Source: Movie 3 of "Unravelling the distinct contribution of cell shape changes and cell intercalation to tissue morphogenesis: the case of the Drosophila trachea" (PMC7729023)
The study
The authors film and stain dorsal branches of the tracheal system in Drosophila embryos. These branches form from the dorsal trunk towards the dorsal midline, with tip cells at the distal end and stalk cells behind, in response to FGF (Bnl/Btl) signalling. The authors ask how changes in cell shape and cell intercalation relate to each other, using tracheal expression of altered proteins, including an actin regulator.

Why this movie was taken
It is the control for the actin imaging. A living embryo carries btl::MoeGFP, a moesin-GFP actin reporter expressed in tracheal cells, without the altered actin regulator. One channel is shown in grey, brighter where there is more labelled actin. Embryos were selected at late stage 13. Each frame is a maximum projection of a confocal Z-stack, 30 s apart; the printed clock (hh:mm:ss) runs from 00:00:30 to 02:59:30. Scale bar 10 µm. Tilted black edges are outside the realigned image.

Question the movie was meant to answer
Where is actin found in the cells of a control dorsal branch, and how does its distribution behave over time?

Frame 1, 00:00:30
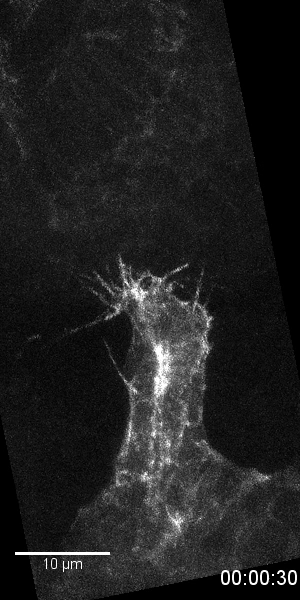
A dorsal branch is growing out of the dorsal trunk towards the dorsal midline, led by its tip cells. In this system, epidermal cells ahead secrete the FGF Bnl, and tip cells carrying its receptor Btl respond with protrusions and migrate. Their pull stretches the stalk cells, which start side by side around a shared lumen and then intercalate into an end-to-end chain, remodelling their apical junctions. No cells divide, so the branch lengthens by rearrangement and shape change. Moesin-GFP binds F-actin, so this control asks where tracheal cells keep their actin during that process and how stable it is.

At late stage 13 the branch is short and broad, about 20 µm long and 8 µm wide, and still flares into the trunk, so most elongation probably lies ahead. The tip cells are actively protrusive: filopodia fan out from an actin-rich leading edge, the longest reaching roughly 10 µm, and one thin protrusion leaves the stalk's flank. The strongest actin inside the branch is a rod about 5 µm long just behind the tip, continuing towards the trunk as fainter lengthwise lines. Its central position suggests apical actin along the forming lumen and junctions, though without a junction marker a projection cannot prove this. Thinner cortical actin outlines the basal sides of the branch.

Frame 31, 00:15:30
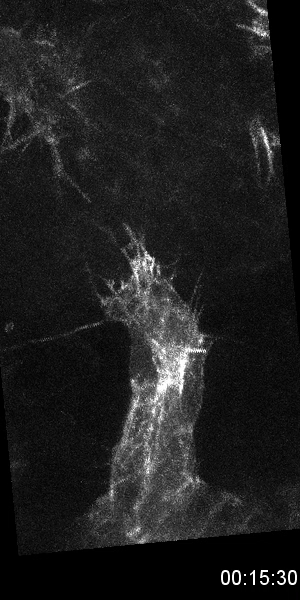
The tip cells are repeatedly rebuilding a contractile-looking actin pool at their rear while they keep protruding in front. The actin behind the tip curves round a small cell body beside the rod by 00:03:00, forms a partial ring at 00:05:30, spreads as a dense band across the branch by 00:07:00 to 00:08:00, weakens into lengthwise strands, then thickens again by 00:15:30. Actin along one side of the tip brightens and fades too. Such minute-scale turnover suits cell cortex, perhaps contracting with myosin and hauling the cell body forward. The rod is different: between the assemblies, from 00:10:30 to 00:14:30, it shows again in the same place, slightly bent. Two pools therefore seem to overlap here, a brief cortical one and a steadier axial one that still fits apical junctions or lumen, as do the fainter lines that persist down the stalk.

The branch gains about 5 µm with little stalk narrowing, so intercalation cannot be inferred yet. Most filopodia change, but one long lateral filopodium persists, perhaps adhering to something. Other tissue bearing filopodia comes into view ahead, in more than one place; nothing here identifies it.

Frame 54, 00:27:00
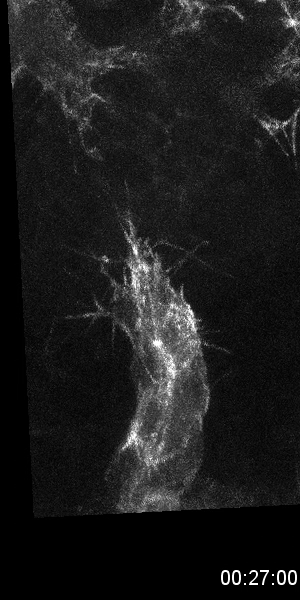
The tip cells keep assembling and dismantling actin at their rear, so the cortical pool behaves as a recurring pulse rather than a fixed structure. The dense band shrinks back to the bent rod, which meets a transverse line by 00:19:30, probably the tip-stalk boundary; the line then fades. Actin flares on one flank at 00:23:00, gathers behind the tip with oblique cables at 00:25:00, and clears to leave a thin central streak by 00:27:00, in the rod's position. Relocation within 2–4 minutes suits transient cortical contraction, although neither myosin nor tension is visible here. Stalk cells do something similar: a patch brightens on the leading flank near the branch base from about 00:25:30.

The leading cells form a point, with actin aligned lengthwise into the foremost protrusion, at 00:20:30; they blunt around 00:23:00 and sharpen again by 00:25:00. That protrusion gains less than 2 µm, the branch hardly lengthens and the mid-stalk stays nearly as wide, so intercalation still cannot be inferred. The long lateral filopodium is gone, replaced by shorter branched ones, so any adhesion was temporary. The stalk's lengthwise lines also break up, making the apical-junction or lumen reading less secure there.

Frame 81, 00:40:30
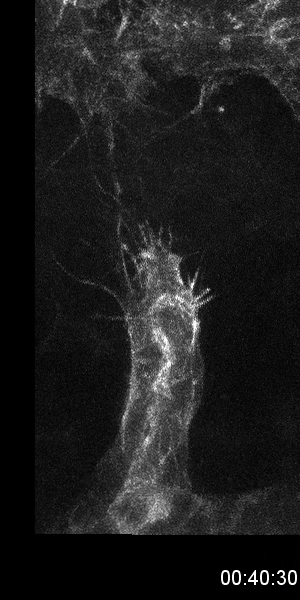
The branch holds two kinds of actin: a steadier axial structure and shorter-lived cortical assemblies at the tip. The central rod, with its bright distal spot, keeps its place from 00:27:00 to 00:36:00 and is faint by 00:38:30. Then, at 00:39:00, a spiky actin burst spans the branch at the rod's distal end. Within a minute the burst shifts to one flank, which sprouts short filopodia, and by 00:40:30 it has become a thin transverse arc just ahead of the rod. The rod is kinked from 00:39:30 to 00:40:30, as this happens. Its persistence suits an apical lumen or junction; the kink could mean that the apical surface buckles while the cortex around it contracts, though tension is not measured.

Meanwhile the pointed tip, with its lengthwise actin, becomes broad and fringed with short filopodia, which also suits contraction behind the front.

Thin processes now seem to bridge the tip and the tissue ahead, although a projection cannot prove contact. That tissue has become a broad, filopodia-bearing sheet. Elongation is slight and the stalk stays wide, so intercalation is still not evident.

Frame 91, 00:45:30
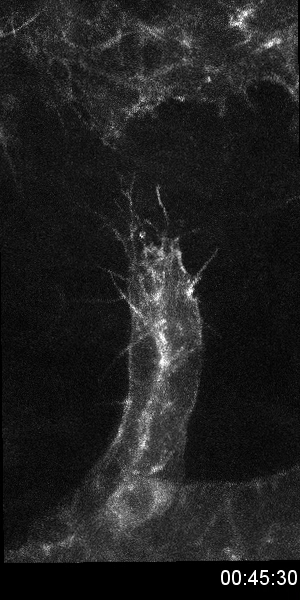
The tip cells dismantle their transverse arc within a minute, while the axial actin behind it persists, strengthening the split between fleeting cortical assemblies and a steadier core. The kinked rod survives the arc's loss and straightens by 00:43:00 without clear branch elongation, but it bends again at 00:44:30 to 00:45:00 with no arc ahead of it, and a slight bend remains at 00:45:30. Its shape therefore does not simply follow that cortical assembly; slack or local push from the cells around it could also bend it.

The rod lies between darker areas that look like cell bodies on either side. Oblique lines meet at its proximal end by 00:43:00 and outline a stalk cell below, and others run from its bright node towards one flank by 00:44:30. This resembles neighbouring cells meeting around a common apical line, so lumen-associated or junctional actin is now the likelier reading. The fainter line also continues down the stalk.

The long processes towards the tissue ahead are lost early, so any contact was brief. One lateral filopodium lasts about four minutes, while others extend from the tip's shoulder. The stalk keeps its width, giving no sign of completed intercalation.

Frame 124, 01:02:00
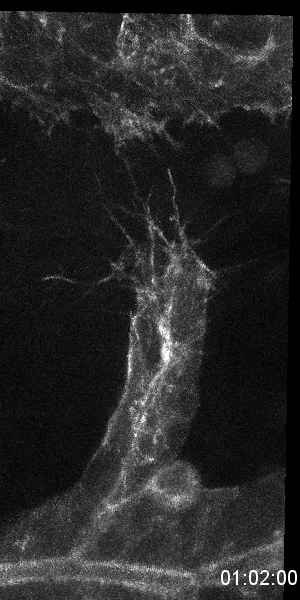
The branch cells keep a lasting actin-rich apical core while their basal cortex remodels within minutes. The axial rod stays throughout, and by 00:59:30 a thin line runs from the branch base towards the paired, parallel lines of the dorsal trunk, probably actin lining its lumen, newly brought into view. This apparent continuity favours a lumen or apical-junction reading.

Rounded cells become outlined on either side of the rod, one at 00:51:00 and the opposite one by 00:53:30, with rear edges curving to its proximal end. The cells there still seem paired around a shared apical line, before intercalation. Flank actin is briefer: it flares below a side protrusion at 00:51:00, then forms patches on both flanks at 00:56:30, perhaps local contraction.

A separate round cell, about 4–5 µm across and ringed by labelled actin, sits in the corner between branch and trunk. It overlapped the trunk at first and now bulges into the cavity. It may be a cell leaving the trachea or a labelled cell passing by, and it is not part of the stalk's order.

The tip cells replace their filopodia, including one about 10 µm long reaching sideways, yet the branch barely lengthens or narrows. Protrusion alone is therefore not producing net advance.

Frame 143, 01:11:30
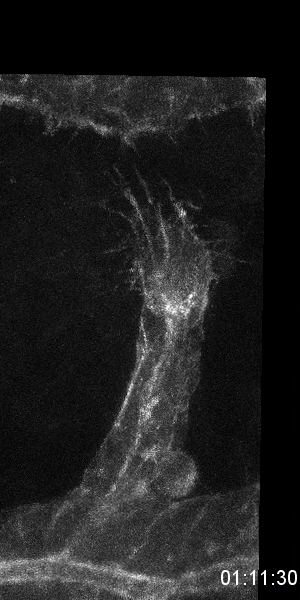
The tip cells again pulse actin at their rear, while the axial core persists beneath. A dense mesh spreads to one side of the rod at 01:03:30 and is gone by 01:05:00. A thin transverse bar caps the rod's distal end at 01:06:30, then disperses by 01:08:30. By 01:11:30 a broad band crosses almost the whole branch. Three assemblies near the same place suggest a favoured site, probably the tip-stalk boundary, where cortical contraction could draw the cell rear forward. Neither myosin nor force is visible.

The rod stays bent at 01:08:30 without the bar, so again its bends do not track the cortical assemblies. Only its proximal part shows below the final band, which may simply overlie the rest in projection.

The tip cells now carry lengthwise actin cables running into forward filopodia, and the long lateral filopodia give way to shorter ones. The tip body reaches 2–3 µm further forward and the stalk just behind looks slightly narrower, but its width fluctuates, so intercalation remains unproven.

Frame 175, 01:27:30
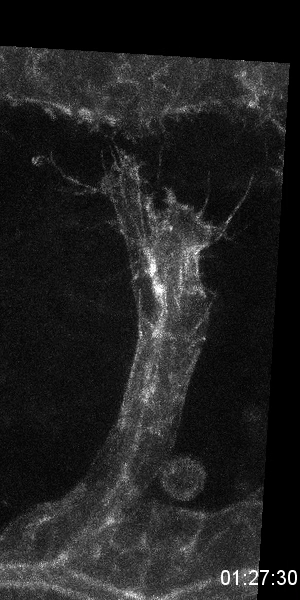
The tip cells are now making net advance, and they separate into two fronts: a slender leader packed with lengthwise actin cables moves about 6 µm towards the tissue ahead, while a broader neighbour with shorter filopodia gains roughly half as much. Unequal FGF response could underlie this, but no Bnl or receptor activity is visible. One long lateral filopodium appears by 01:25:00 and has shortened by 01:27:30, when a small labelled ring lies at its end, perhaps a shed fragment.

The bright axial rod follows, shifting roughly 5 µm away from the trunk while a fainter line still joins it to the branch base. This suits an apical core being drawn out with the advancing cells.

Stalk cells also form brief basal actin patches, on one flank near the base at 01:19:30 and the opposite flank at 01:22:00, then as a band across the upper stalk at 01:25:00, mostly gone by 01:27:30. I was therefore too narrow in tying these pulses to a favoured tip-stalk site; they probably reflect cortical contraction along the branch. The round cell at the branch base has separated from the stalk and lies free in the corner. The stalk has not clearly narrowed, so intercalation remains unproven.

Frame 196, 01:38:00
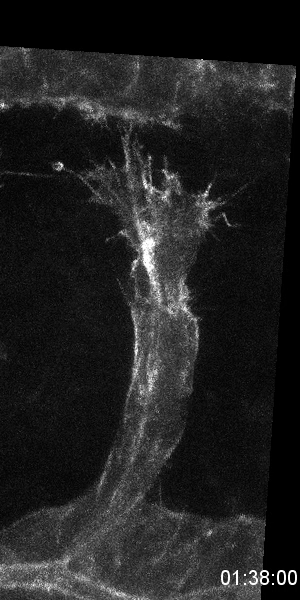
The tip cells have become clearly distinct from the stalk. The lagging front cell now tapers backwards to a narrow neck where it meets a stalk cell, leaving a step in the branch flank. Actin marks its rear edge obliquely at 01:31:00, fades by 01:34:30, and gathers at the step again by 01:38:00, so the tip-stalk boundary does contract or remodel repeatedly, even if other pulses occur elsewhere. The leader spreads forward cables and nearly reaches the tissue ahead.

The axial rod blurs briefly at 01:31:00, then becomes brighter and longer by 01:36:30, its distal end moving forward between the tip cells. This suits apical actin concentrating as the core is drawn out. The small cell beside it stays outlined. The mid-stalk slims from about 8.4 to 7.5 µm while the branch base, already slimmer, changes little. Lengthening at nearly constant volume would do this, so stretching explains it and intercalation is still unproven.

The small ring near the long lateral filopodium persists as that filopodium changes; a thin process from outside the field now also extends towards it. The round cell at the branch base dims and is lost by 01:32:00, probably because it moves out of the imaged depth.

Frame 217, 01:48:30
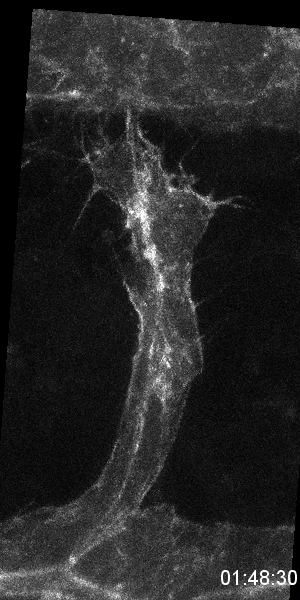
The apical core is being drawn out with the tip cells while the cortex around it keeps contracting locally. Actin flares on the lagging side of the stalk at 01:39:30, gathers at the tip-stalk step by 01:41:30, and runs as a cable along the opposite flank at 01:43:30, loosening by 01:45:00. The step then smooths into a longer neck.

The axial rod looks broken at 01:43:30, becomes continuous by 01:45:00, and is longer and beaded by 01:48:30, its distal end further forward between the tip cells. Extension of shared apical junctions or lumen would explain this.

The small cell beside the rod is outlined at 01:45:00 but nearly lost by 01:48:30, leaving a notch and a thin stalk process pointing forward. It may be thinning or slipping behind its partner, an early step towards end-to-end order, although dimming could mimic this. The stalk also looks slightly slimmer, so stretching is better supported than completed intercalation.

The leader's foremost protrusion now reaches the edge of the tissue ahead, at least in projection.

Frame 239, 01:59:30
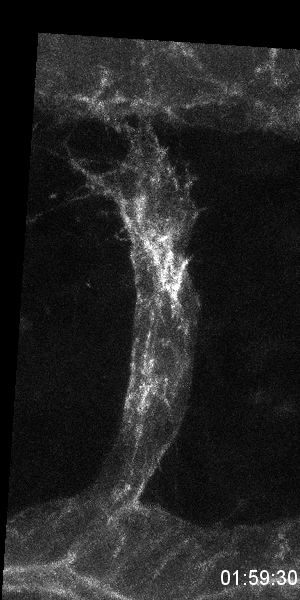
The tip cells rebuild a strong cortical actin pool at the rear of the lagging front cell while the apical core stays in place. By 01:54:00 that cell is rounded and outlined, with the rod along its inner side and an arc closing its rear against a bulging stalk cell. The boundary persists at 01:57:30, then becomes a dense oblique mesh by 01:59:30, the brightest actin in the branch, probably contraction at this tip-stalk contact.

A second contact shows lower down. At 01:55:00 to 01:55:30 a thin straight actin line crosses the stalk about 10 µm from the trunk. It probably marks the boundary between an upper and a lower stalk cell, an early hint of end-to-end order, although two cells overlapping in projection could give the same line.

Between 01:56:00 and 01:57:30 the core lengthens into a slender streak and resolves partly into two parallel lines, as expected for paired apical junctions or lumen walls.

The opposite flank is continuous again by 01:50:30, so the notch was not a cell slipping away. That side does remain a narrow, elongated strip.

The lagging cell loses its long lateral filopodium and broad shoulder, while the leader's processes overlap the tissue ahead. The stalk keeps its width, so intercalation remains unproven.

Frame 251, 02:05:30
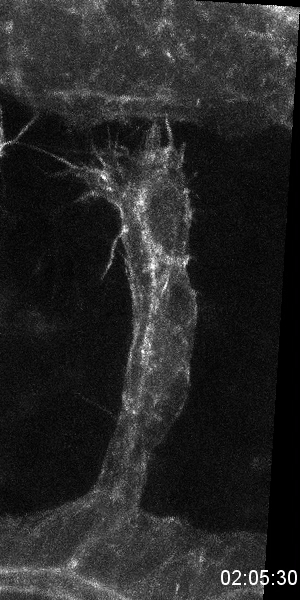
The lagging front cell condenses the oblique actin mesh at its rear into a compact focus within a minute, then dismantles it. The focus is intense at 02:00:30, with a spike pointing into the cell by 02:01:30; it shrinks through 02:03:30, disperses by 02:04:30, and leaves a thin transverse line at the tip-stalk boundary. This inward gathering strengthens the contraction reading. The boundary barely moves, so the pulse probably reshapes the contact or bears tension rather than hauling the cell forward.

The lower stalk contact returns and lasts. From 02:01:00 to 02:05:00 an irregular actin line crosses the stalk about 10 µm from the trunk, close to where one lay at 01:55:00, and the stalk on the trunk side of it holds less labelled actin. It probably marks the rear of an upper stalk cell against a lower one. At 02:05:30, when the view shifts slightly, that upper cell bulges beside the core and ends abruptly above a slimmer base. Cells here may be approaching single file, but stretching alone could explain the shape.

The apical core outlasts this turnover as parallel lines, then as a continuous streak running from beside the front cell down the stalk. The leading side bundles its lateral actin into a curved cable, then sends one filopodium backwards and another towards a process at the field edge, probably from a neighbouring branch.

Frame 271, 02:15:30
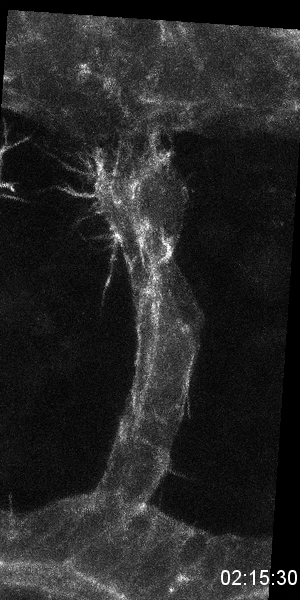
The lagging front cell contracts its rear contact again, and this time its neck narrows. Actin there loosens by 02:09:00, gathers at the outer corner from 02:10:30, and becomes a bright hook by 02:15:30 as the branch flank draws inwards by roughly a quarter. That fits local cortical tension, probably actomyosin, reshaping the tip-stalk contact more than the previous pulse did. A stalk-flank patch at 02:09:00 is gone by 02:10:30, while the apical core persists as two roughly parallel lines.

The actin at the foot of the bulging upper stalk cell flares again, at 02:11:30 to 02:12:00 and at 02:14:00, still 10–12 µm from the trunk. This recurrence supports a lasting contact between an upper and a lower cell. Below it, by 02:15:30, a rounded, outlined cell fills much of the widened base. Two cells may be stacking end to end, although overlap in projection could mimic this. Steady stretching would not widen the base; cell bodies are probably shifting along the branch.

The leader renews its lateral filopodia, and a backward one, nearly lost at 02:07:00, re-forms and lasts.

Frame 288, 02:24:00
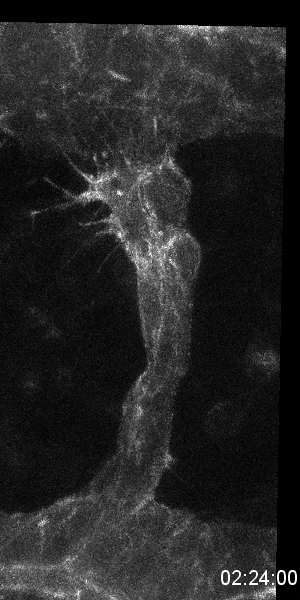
The lagging front cell's rear contact relaxes and contracts again, while the stalk behind it becomes clearly thinner. Its actin peaks as a dense mesh at the narrow neck at 02:17:00, largely clears by 02:18:30 as the neck widens, then flares on the outer flank, fills the neck as a dense transverse band at 02:20:00 to 02:20:30, and shrinks to short spikes by 02:21:00. The earlier neck narrowing was therefore reversible, and this second band did not repeat it visibly.

The mid-stalk narrows from about 7 to 5.5 µm, the largest width change so far. At 02:17:30 to 02:19:30 the upper stalk cell is outlined with a rounded rear, its contact with the lower stalk. From 02:21:00 a step on the leading cell's side separates the slimmer upper stalk from a lower cell body. The mid-stalk bulge flattens by 02:22:30, and by 02:24:00 a rounded, actin-outlined bulge sits directly behind the front cell. A stalk cell body has probably shifted forward, although a local cortical bulge could look similar.

Thinning without branch lengthening is not simple stretching; together with the outlined rear it fits pairing giving way to end-to-end order, but overlap remains possible without junction labelling. The outlined basal cell is lost by 02:17:00. The apical core persists, though it is fainter and wavier by 02:24:00.

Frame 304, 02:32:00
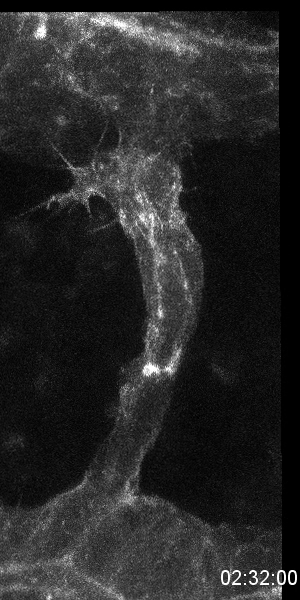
The stalk cells show end-to-end contact more strongly than before. A thin transverse actin line crosses the stalk by 02:29:30 at the step noted earlier, is fainter at 02:30:30, then becomes an intense bar with one bright end by 02:32:00. Lines have flared on and off at the rear of the upper stalk cell since 01:55:00, so this is probably the same contact between an upper and a lower cell, with its cortex now contracting hard, much as at the tip-stalk boundary. It has moved from about 10 to 14 µm from the trunk, as if the upper cell's rear were drawing forward. At 02:25:00 another line crosses the stalk about 19 µm from the trunk, so not every such line marks this one contact. A brief contractile band could look the same, so intercalation remains likely but unproven without a junction marker.

Two long lines in the upper stalk diverge and run down towards the bar, apparently outlining an elongated cell. Some parallel lines I assigned to the lumen may therefore be lateral cell edges.

The rounded bulge behind the lagging front cell spreads into a longer swelling as the stalk bows to that side, while the lower stalk keeps its narrowed width. The tip cells' rear actin flares on the outer corner at 02:28:00 and on the leading flank at 02:30:30, then disperses, with filopodia renewing but little net advance.

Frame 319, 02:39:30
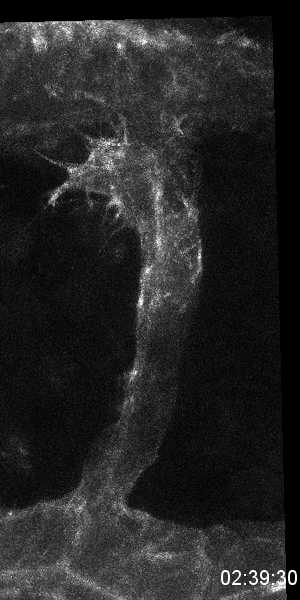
The upper stalk cell now appears to draw its rear end forward, the strongest evidence yet for cells sorting end to end. The bar disperses by 02:33:30. Actin then gathers in patches just ahead of its former place at 02:34:30 and on one flank at 02:35:30. The edge of the actin-rich upper cell moves from about 14 µm from the trunk at 02:32:00 to 17–18 µm by 02:36:30 and about 19 µm by 02:39:30, close to one branch width. The lower stalk, poorer in labelled actin, spans the vacated length, and the step between them flattens. Probably cortical actomyosin retracts the upper cell's rear while the lower cell elongates; shifting cortical patches could mimic this, and apical junctions remain unseen.

The lagging front cell's rear pulses three times: an outer-corner patch at 02:33:30 that breaks into thin cables within a minute, a compact corner focus at 02:36:30, and a broad mesh at 02:38:00 that condenses into a spiked focus at 02:38:30 and fades. Between the last two, a star-shaped focus forms on the axial core at 02:37:00 and spreads towards the leading flank. The core remains as a lengthwise streak between the tip cells afterwards, and filopodia renew without much net advance.

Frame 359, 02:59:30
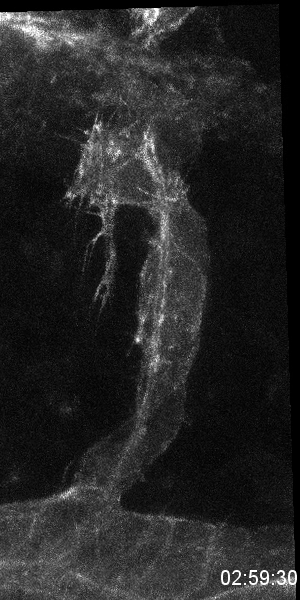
The two tip cells now behave differently. The lagging front cell, rounded and poorer in labelled actin, moves about 5 µm dorsally beneath the tissue ahead between about 02:42:00 and 02:54:00 and becomes the foremost cell. The former leader stays behind, and from rearward filopodia that begin near 02:48:30 it builds a thick, branched process towards the trunk by 02:59:30. In other embryos the fusion cell takes the dorsalmost place while the terminal cell sprouts a ventral branch (PMC5117212), so these are probably those two fates, though no marker shows it.

The stalk cells squeeze at their contact and then relax. The upper cell rounds up above a pinch by 02:46:00, a bar crosses the whole stalk at 02:48:30 and condenses to an intense focus on one flank at 02:49:00, weaker patches follow until about 02:56:00, and by 02:59:30 the flanks run smoothly again. Cortical actomyosin probably drives this. The upper cell's rear holds 17–19 µm from the trunk until about 02:52:30, then lies near 13 µm by the end, so the retraction lasted some 15 minutes and was largely reversed.

The apical core is now one nearly continuous streak from tip to branch base, persisting as cortical assemblies come and go, including a V-shaped one at the tip-stalk boundary at 02:43:00. Upper and basal cell bodies bulge on opposite sides of it, fitting a staggered, near end-to-end order; completed intercalation remains unproven.

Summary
FGF-responsive tip cells pull a tracheal dorsal branch out of the trunk, and the stalk cells behind lengthen and rearrange without dividing. This branch nearly doubled in length, in two steps: from about 21 to 26 µm by 00:15:30, then, after a pause until about 01:02:00 in which filopodia turned over without net advance, to about 38 µm by 01:48:30, when the tip reached the tissue ahead, at least in projection. It then held that length. The tip cells had separated into a leader and a lagging cell by 01:27:30. At the end the lagging cell moved dorsally beneath that tissue, while the former leader grew a process back towards the trunk (02:59:30).

Throughout, cortical actin assembled and dispersed within minutes, especially at the tip-stalk boundary, probably through actomyosin contraction. A short axial actin rod meanwhile drew out into a nearly continuous streak, probably apical junctions or lumen. Stalk cells first appeared paired (00:53:30). From 01:55:00 transverse lines recurred between an upper and a lower stalk cell, and the upper cell's rear later moved forward by a branch width and largely back (02:32:00 to 02:59:30). The mid-stalk narrowed by about a third, from almost 9 to under 6 µm, much of it at 02:15:30 to 02:24:00, after lengthening had stopped. Intercalation is likely underway, with completion unproven.

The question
The movie answers this partly. Actin lies in three places: tip-cell filopodia and forward cables (00:00:30, 01:11:30, 02:59:30); a central core, probably apical (00:45:30, 01:38:00, 02:59:30); and the basal and lateral cortex, thin except where it flares. The core lasts and lengthens, with brief fading and kinking. In other control branches filmed in the same study, a label that looks junctional traces a similar axial line from trunk to tip, which supports the apical reading. Filopodia turn over in minutes, and cortical meshes, bars and foci recur most strongly at the rear of the tip cells (00:08:00, 00:39:00, 01:59:30 to 02:05:30, 02:15:30 to 02:20:30), with others along the stalk (01:22:00, 02:32:00, 02:49:00). Projection and the absence of junction, myosin or membrane markers in this movie leave the apical identity, the contractions and their effect on intercalation uncertain.

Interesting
First, actin pulses recur where the lagging tip cell meets the stalk, and one narrowed the neck reversibly (02:15:30 to 02:18:30). They may bear tension or reshape the contact without hauling the cell forward. I am confident they recur, but not of their function. Imaging myosin with E-cadherin, then cutting the boundary by laser during and between pulses, would test this.

Second, a contact between an upper and a lower stalk cell flares repeatedly, shifts from about 10 to 19 µm from the trunk between 01:55:00 and 02:39:30, then falls back to about 13 µm, while the axial core stays continuous. Basal cell rearrangement may therefore be pulsed, reversible and partly uncoupled from the apical core. I am confident of the recurring lines, and moderately sure that they mark one contact. Mosaic membrane labelling with a junction marker would show whether cell bodies reach single file before apical junctions remodel.

Third, the tip cells part ways: one goes dorsally, and the other turns rearward filopodia into a thick, branched process growing towards the trunk (02:42:00 to 02:59:30). This matches the fusion and terminal cells described in other embryos (PMC5117212). The movements are clear, but the fates are a guess. Markers such as Escargot and SRF would test fate, and altering local Bnl would test guidance.

